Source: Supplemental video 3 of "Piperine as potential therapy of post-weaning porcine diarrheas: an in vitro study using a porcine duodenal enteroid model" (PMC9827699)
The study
The authors grow enteroids from duodenal crypts of weaned piglets and use them to test how piperine, an alkaloid from black pepper, affects processes linked to post-weaning diarrhea, including oxidative stress, inflammation, barrier leakage and fluid secretion.

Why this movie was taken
It is one condition of a 3D enteroid assay in which enteroid area serves as the readout of fluid secretion. Enteroids embedded in Matrigel in a 48-well plate were pretreated for 1 h with 50 µM GlyH-101, a known inhibitor of the CFTR chloride channel, before 5 µM forskolin, an adenylate cyclase activator, was added. Companion movies show vehicle, forskolin alone, and forskolin with other compounds. Single greyscale panel, apparently transmitted light; no fluorescent marker is described. Images were taken every 5 min on a Cytation 5; the printed clock runs from 0:00:00 to 3:00:00 (h:min:s). Scale bar 1000 µm.

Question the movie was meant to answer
Does the size of the enteroids change over 3 h with forskolin when GlyH-101 is present, and if so, how?

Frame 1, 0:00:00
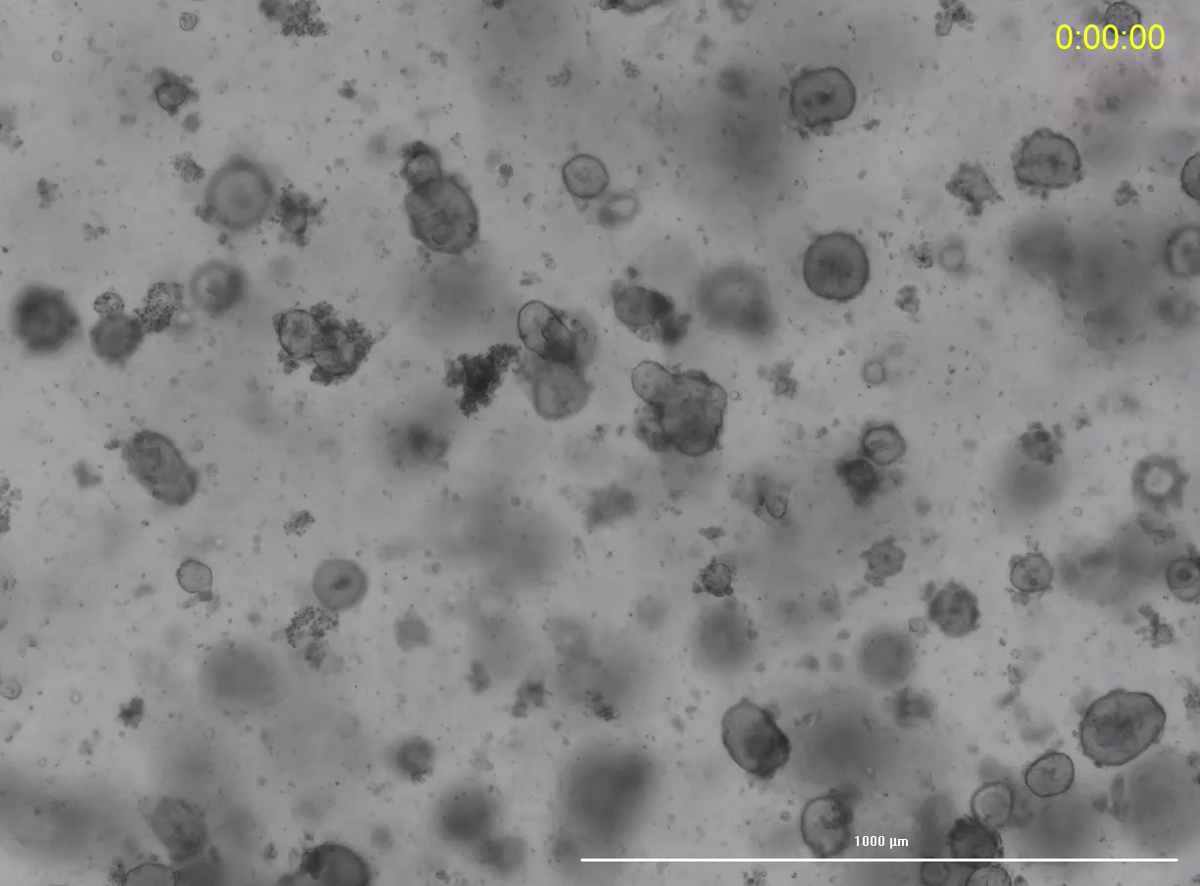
Each enteroid is a closed sac of duodenal epithelium grown from piglet crypt stem cells. Its basolateral side normally faces the Matrigel and its apical side the sealed lumen, so fluid secreted apically is trapped and should stretch the wall. In intestinal epithelium, forskolin raises cAMP, and PKA then opens apical CFTR. Chloride loaded basolaterally, largely by NKCC1, leaves into the lumen, and sodium and water follow. GlyH-101 plugs the CFTR pore from its outer face, which here is the luminal side, so the drug must first cross the epithelium, one likely reason for the 1 h pretreatment. The experiment asks how much swelling depends on CFTR, although 50 µM may also affect other channels.

At clock zero, presumably around forskolin addition, the population is mixed. Most in-focus enteroids are compact, roughly 70–140 µm across. Some are rounded cysts with a thin, smooth rim and a clear lumen, so they already hold some fluid. Others have thicker or lobed walls and dark luminal material, probably shed dying cells, while the granular clumps between them are probably dead cells or failed fragments. Blurred enteroids lie at other gel depths, so their outlines are poor size readouts. One frame cannot show whether secretion is under way; this is the baseline.

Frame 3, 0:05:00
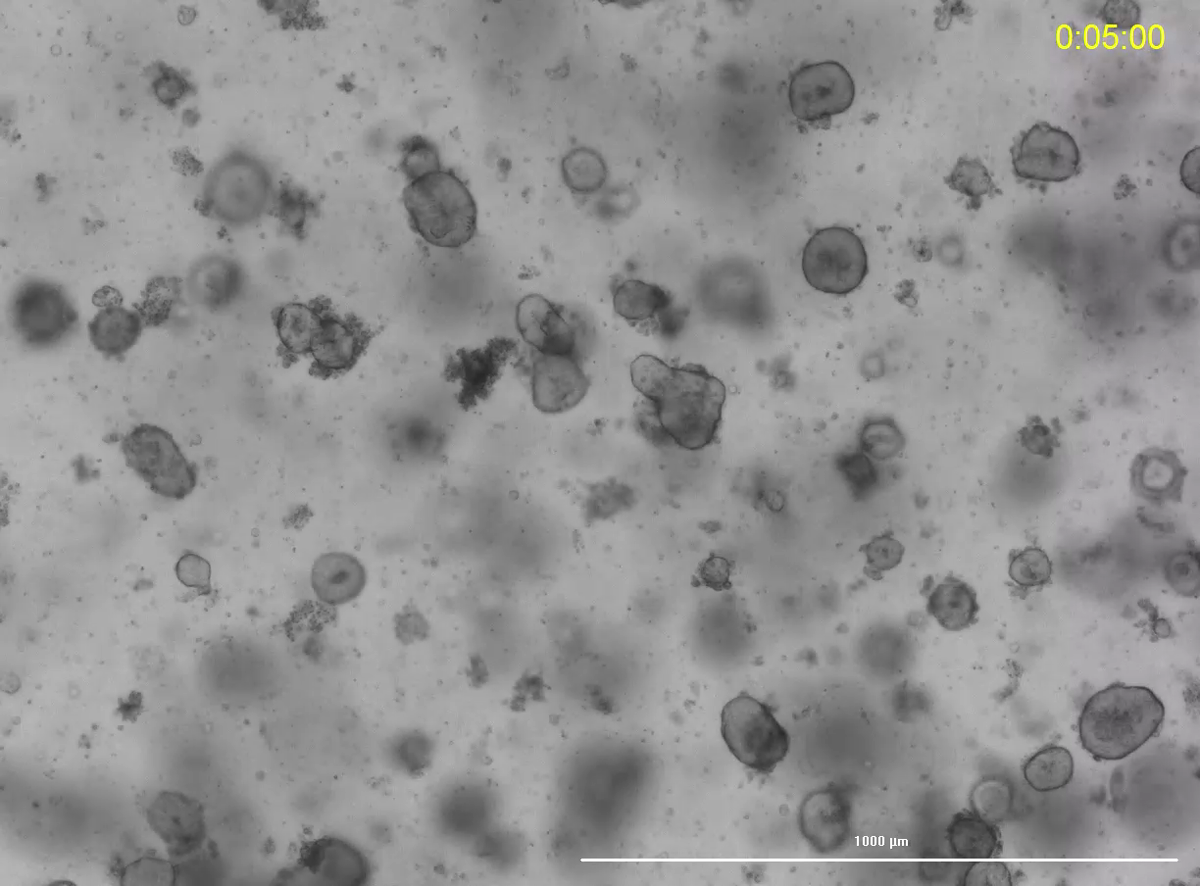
The enteroids have not measurably swelled in the first five minutes. In-focus cysts keep their diameters and wall shapes, and the lobed enteroid keeps its bud and folds, so no detectable net fluid has entered the lumens and none has visibly collapsed or leaked. Several rims look crisper, including those of the lobed enteroid and its neighbours, but the whole field has shifted together and the focal plane has moved, so this is not epithelial thinning or stretch.

This does not yet show that GlyH-101 is working. In other epithelia forskolin raises cAMP within minutes, but trapped fluid usually takes longer to visibly expand an organoid. Area is also a blunt gauge this early: a 2–3% increase in a cyst's diameter, near the limit of what can be judged here, would already mean roughly 6–9% more volume. Blocked CFTR and a normal lag before swelling therefore both remain possible.

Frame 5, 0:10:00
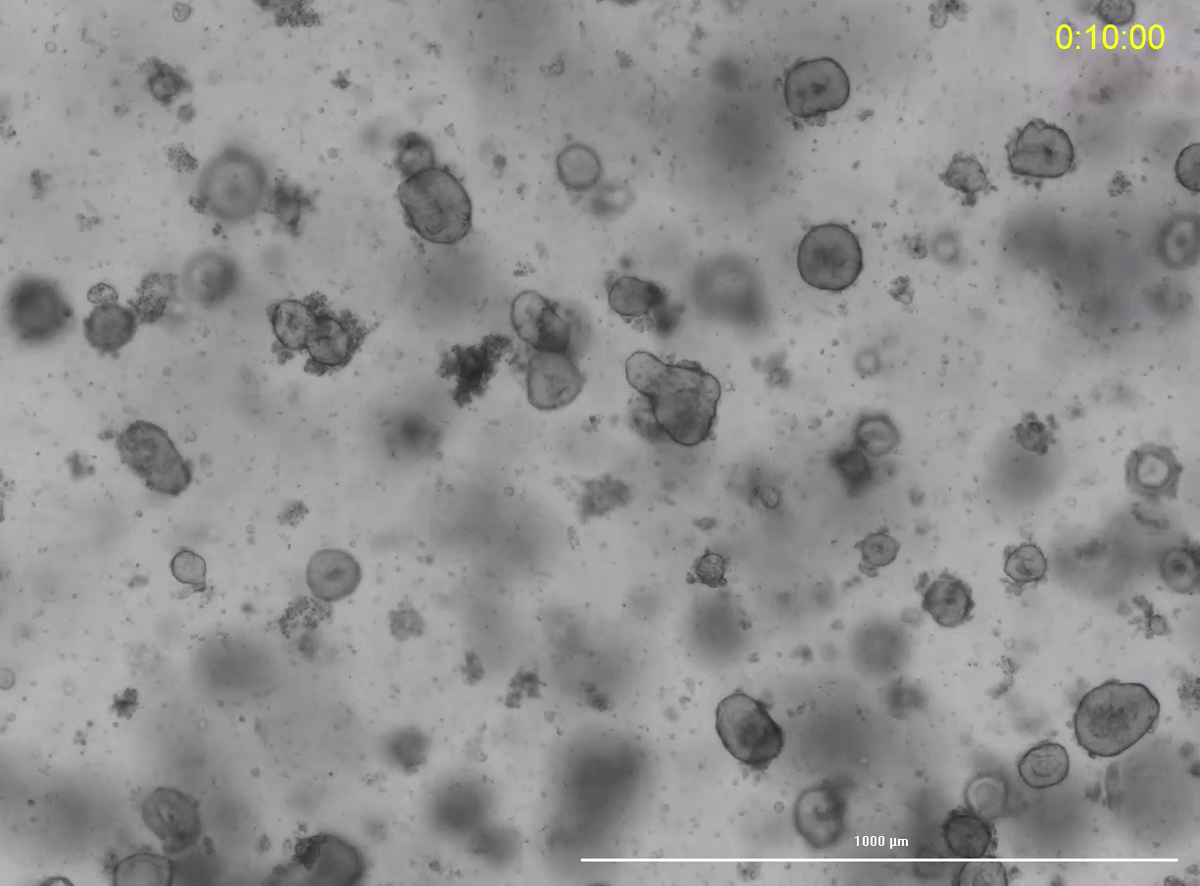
The enteroids still hold their outer size at ten minutes, but the first lumens are opening inside them. A well-focused round cyst remains about 105 µm across, the large oval enteroid about 140 µm along its longer axis, and the lobed enteroid keeps its bud and folds while the whole field drifts together. In the small oval cyst beside the large oval one, a dark central cleft has become a round, clear lumen roughly 30 µm across, while its rim and its equally sharp neighbour look as before, so focus does not explain it. A folded enteroid near the lower edge gains a bright central slit. Such a lumen is only about 5% of the cyst's volume, too little to widen the outline measurably, and the cells may also shrink as they lose salt.

In intestinal epithelium, cAMP both opens CFTR and inhibits sodium absorption through the apical exchanger NHE3. GlyH-101 should block only the first effect, so any remaining cAMP response would still favour fluid retention. Flat outlines are compatible with CFTR block, but ten minutes may still fall within the normal lag, and the forskolin-alone movie is needed to tell these apart.

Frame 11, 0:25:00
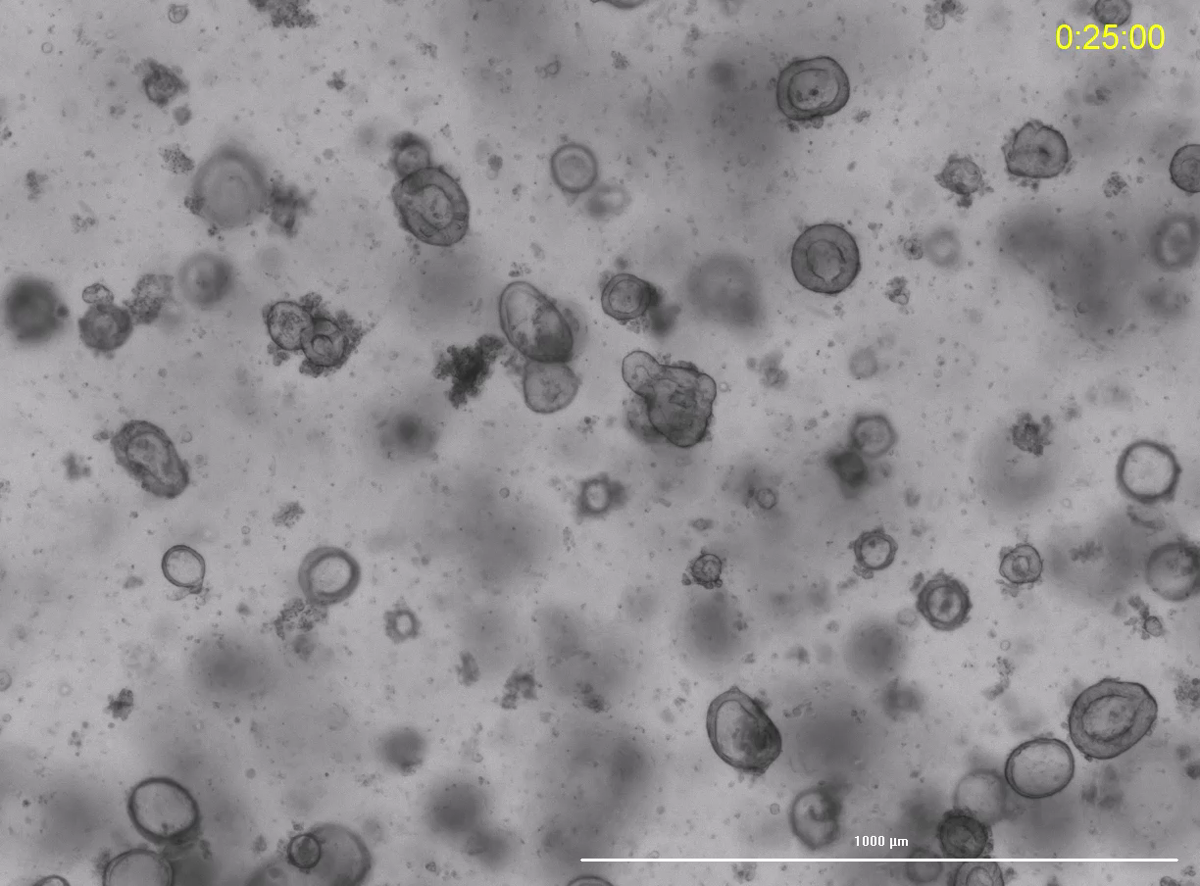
The enteroids are now secreting fluid into their lumens despite GlyH-101. The small oval cyst beside the large oval one, whose lumen had just opened at 0:10, has widened from about 80 to 115 µm in its long axis, already visibly by 0:15, and the folded enteroid near the lower edge has rounded into a thin-walled sac. Their outer rims expand while nearby debris keeps its size, so focus cannot explain this.

Thicker-walled enteroids respond differently: the large oval one opens a clear lumen by 0:20 while its outline grows only slightly, so outer area under-reports early secretion. The epithelium probably flattens as pressure rises. The lobed enteroid barely changes.

Forskolin probably drives this through incompletely blocked CFTR, perhaps because GlyH-101 reaches the sealed lumen poorly, with reduced NHE3 absorption helping retain fluid. Other anion channels could contribute. Partial inhibition remains possible; only forskolin alone can show it.

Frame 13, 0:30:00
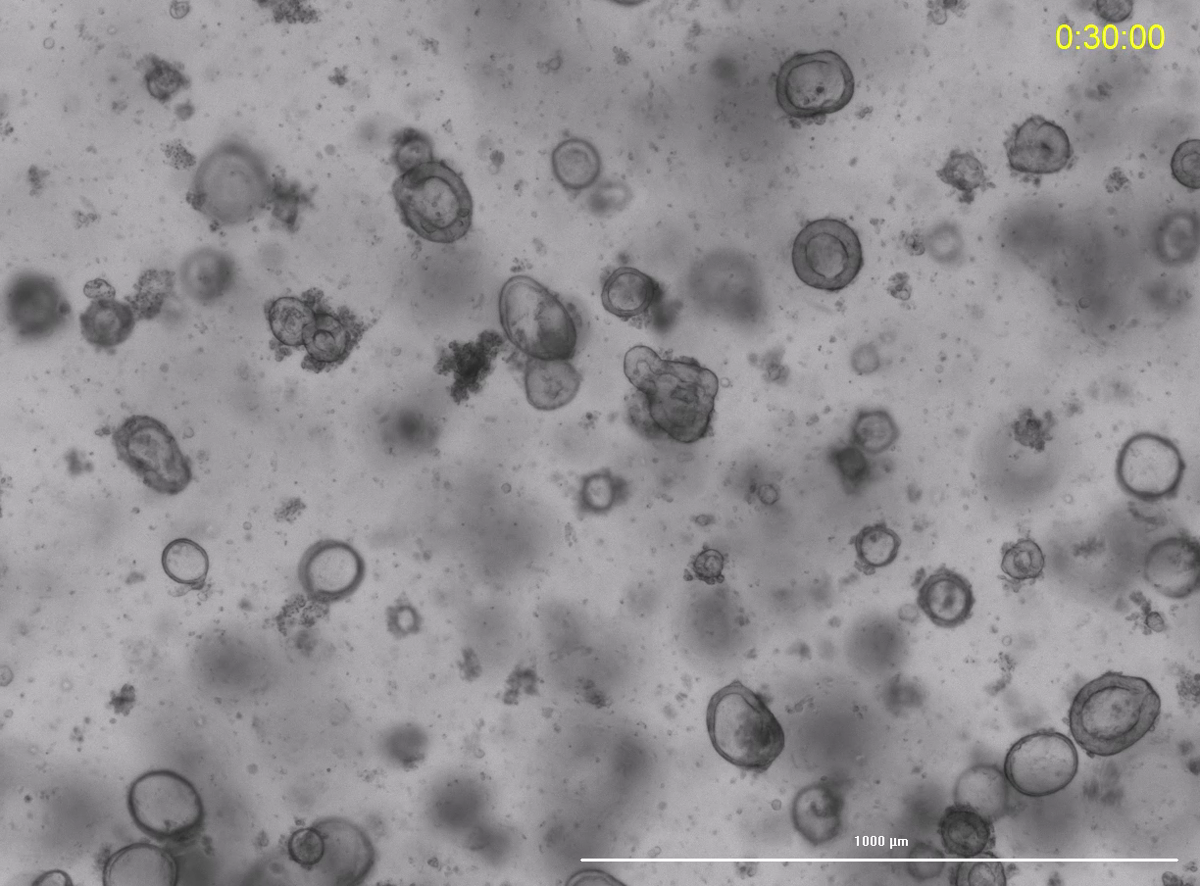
The enteroids keep filling, and secretion shows no sign of slowing. The thin-walled cyst at the right widens from about 104 to 112 µm, roughly 15% more area in five minutes. The small cyst beside the large oval one reaches about 120 µm and becomes rounder, as expected when luminal pressure evens out wall tension.

Thicker epithelia still put much of the new fluid into the lumen before the outline grows. The round thick-walled enteroid opens a wider, smoother lumen at nearly constant outer diameter, while the uppermost one expands both lumen and outline. Their cells are probably shortening and spreading. The lobed enteroid remains nearly unchanged.

GlyH-101 block is known to be weaker at negative membrane potentials, the condition under which chloride leaves these cells. Incoming fluid might also dilute the drug trapped in the lumen, but that is a guess. Residual CFTR activity therefore remains plausible, as do other anion channels.

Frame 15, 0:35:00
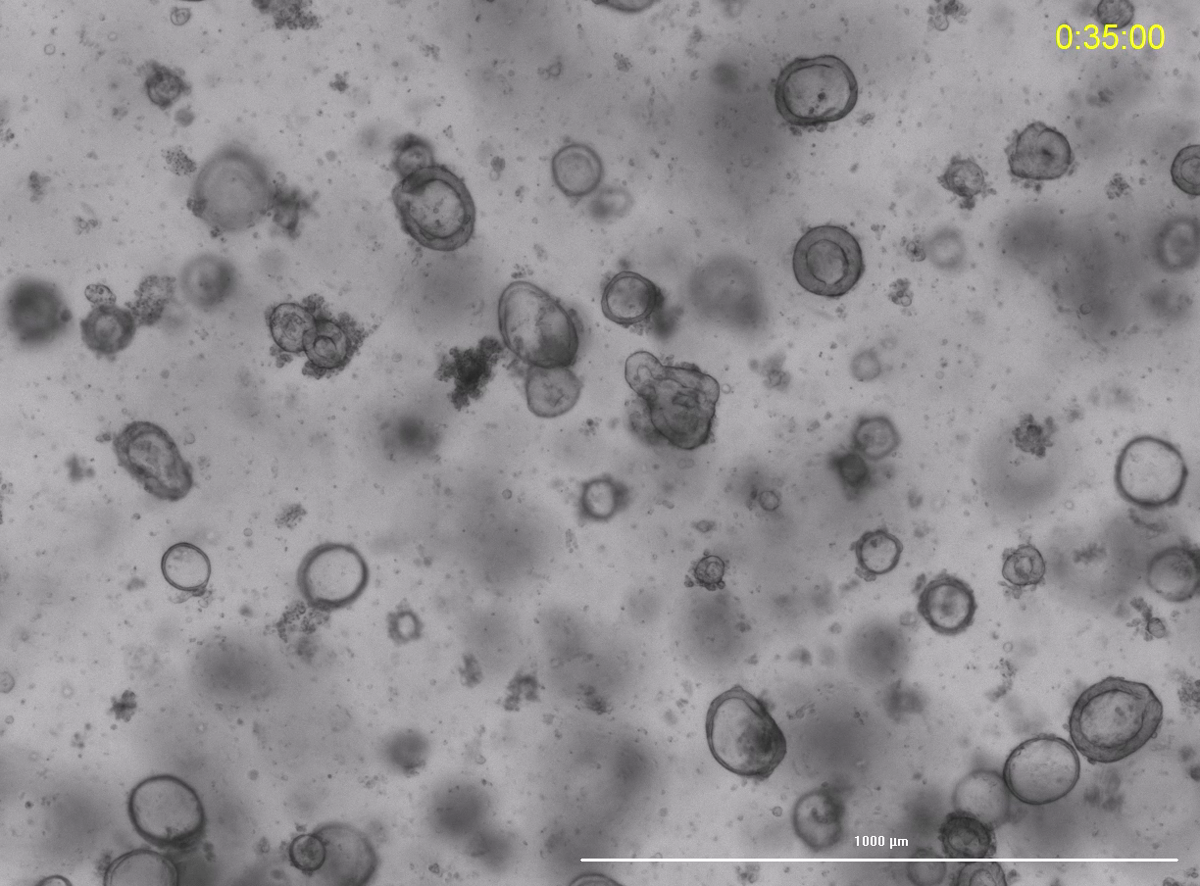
The enteroids continue to secrete at a fairly steady pace, and their walls are holding the fluid. The thin-walled cyst at the right widens from about 112 to 118 µm, roughly 10% more area. The small cyst beside the large oval one lengthens from about 122 to 128 µm, and the uppermost enteroid widens too, while nearby debris keeps its size. A 3 µm outward move of the rim in five minutes means a net gain of about 3 µL of fluid per cm² of epithelium per hour, though one-pixel errors make this rough. No enteroid visibly collapses, so the junctions are probably keeping pace with the stretch.

The epithelia still differ. The round thick-walled enteroid barely changes in lumen or outline over this interval, so its filling has slowed. The lobed one also stays the same, perhaps because it has fewer secreting cells, a stiffer wall or a leak. Sustained secretion argues against complete block of chloride exit, but does not identify the channel.

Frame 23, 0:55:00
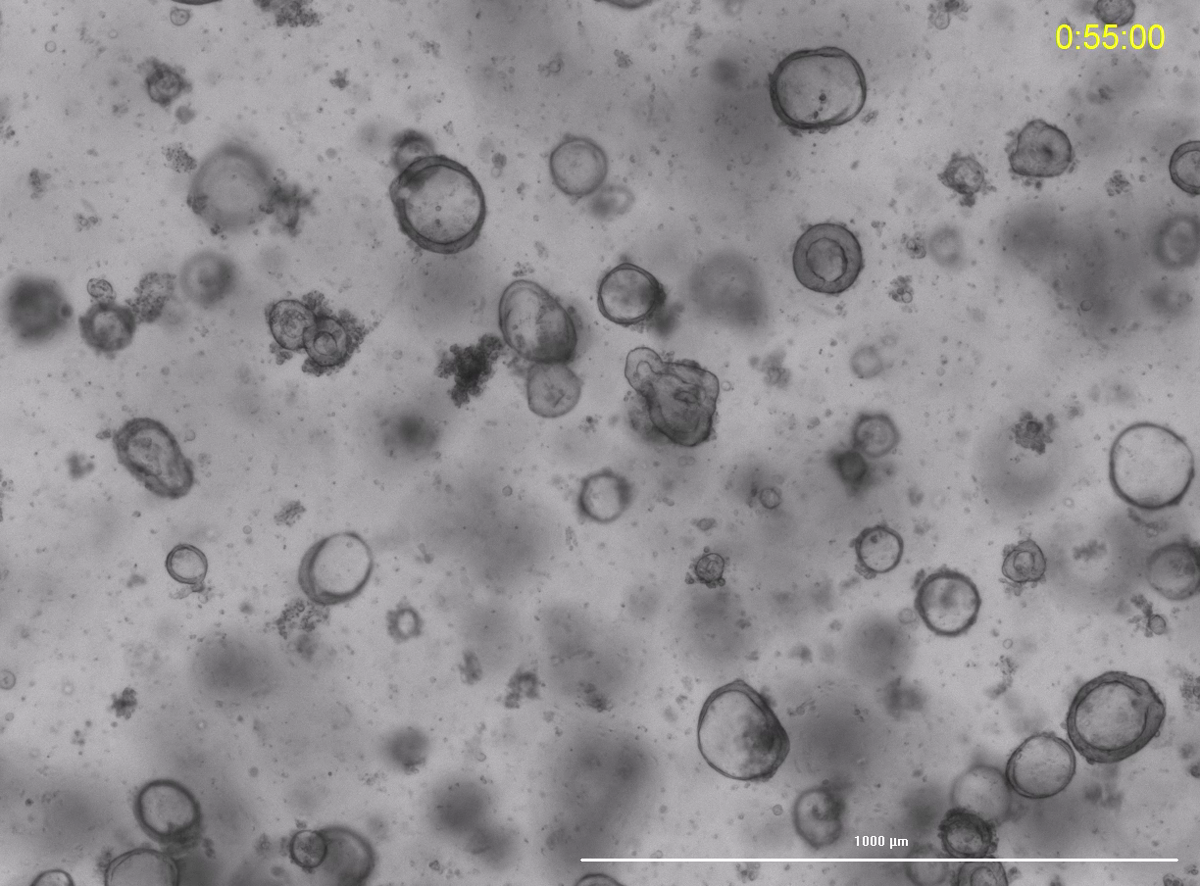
Secretion continues, but some walls no longer hold what they secrete. The thin-walled cyst at the right grows from about 118 to 141 µm, and the uppermost enteroid and the thick-walled one at upper left also expand, the latter flattening its epithelium around a wider lumen.

Four thin-walled cysts shrink abruptly, at different times. The one at lower left drops from about 128 to 105 µm, mostly by 0:40, losing nearly half its volume while its wall thickens. A smaller cyst shrinks by 0:50. Another swells from roughly 116 to 137 µm by 0:50, then falls to about 120 µm; the small cyst beside the large oval one also shrinks by 0:55. Such abrupt loss fits a local tear or junction opening better than absorption, and survival as closed outlines suggests resealing. My 0:35 inference that junctions keep pace therefore fails for these cysts.

Their lost area probably reflects overfilling rather than delayed GlyH-101 block, so mean area now underestimates secretion. The round thick-walled and lobed enteroids remain nearly unchanged.

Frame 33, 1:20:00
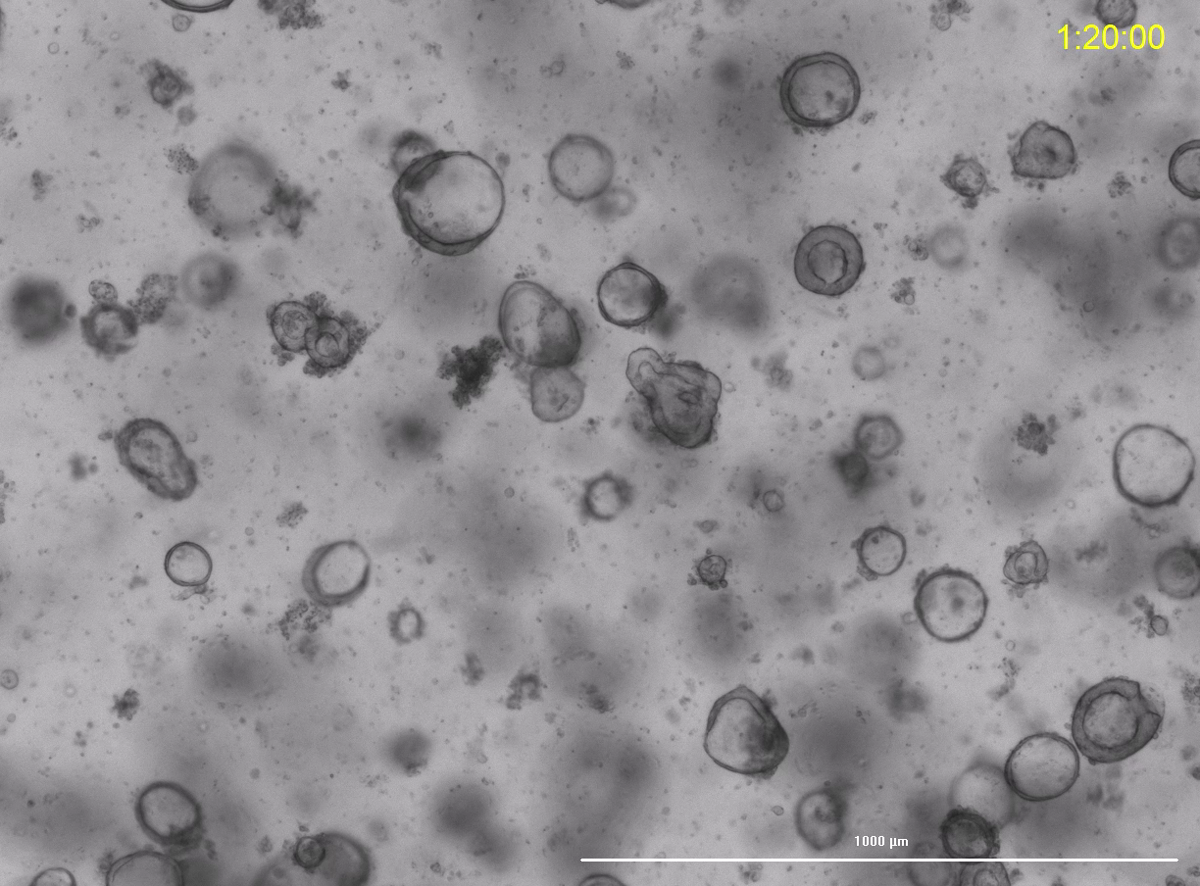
Secretion and wall failure now run side by side, so enteroids diverge. The thick-walled one at upper left gains most, about 157 to 183 µm, its lumen bulging against one thinned side while the opposite epithelium stays thick; the more compliant cells probably take most of the stretch. Two smaller cysts also widen steadily, one from about 109 to 123 µm and another from 101 to 113 µm, so forskolin-driven chloride exit still continues despite GlyH-101.

Others lose fluid. The uppermost enteroid holds near 160 µm until 1:10, then drops to about 133 µm. The thick-walled large oval one at lower right loses lumen space by 1:10 as its wall thickens, probably elastic recoil once pressure is released. Its wall notches inward at one place, beneath a thin-edged pocket of loose debris left behind in the gel, which may mark where fluid escaped. The thin-walled cyst at the right has plateaued.

Recovery differs. The small cyst beside the large oval one shrinks further to about 105 µm by 1:00, then refills to about 122 µm, which supports my 0:55 suggestion of resealing. The lower-left cyst has barely refilled: it may still leak, or secrete less.

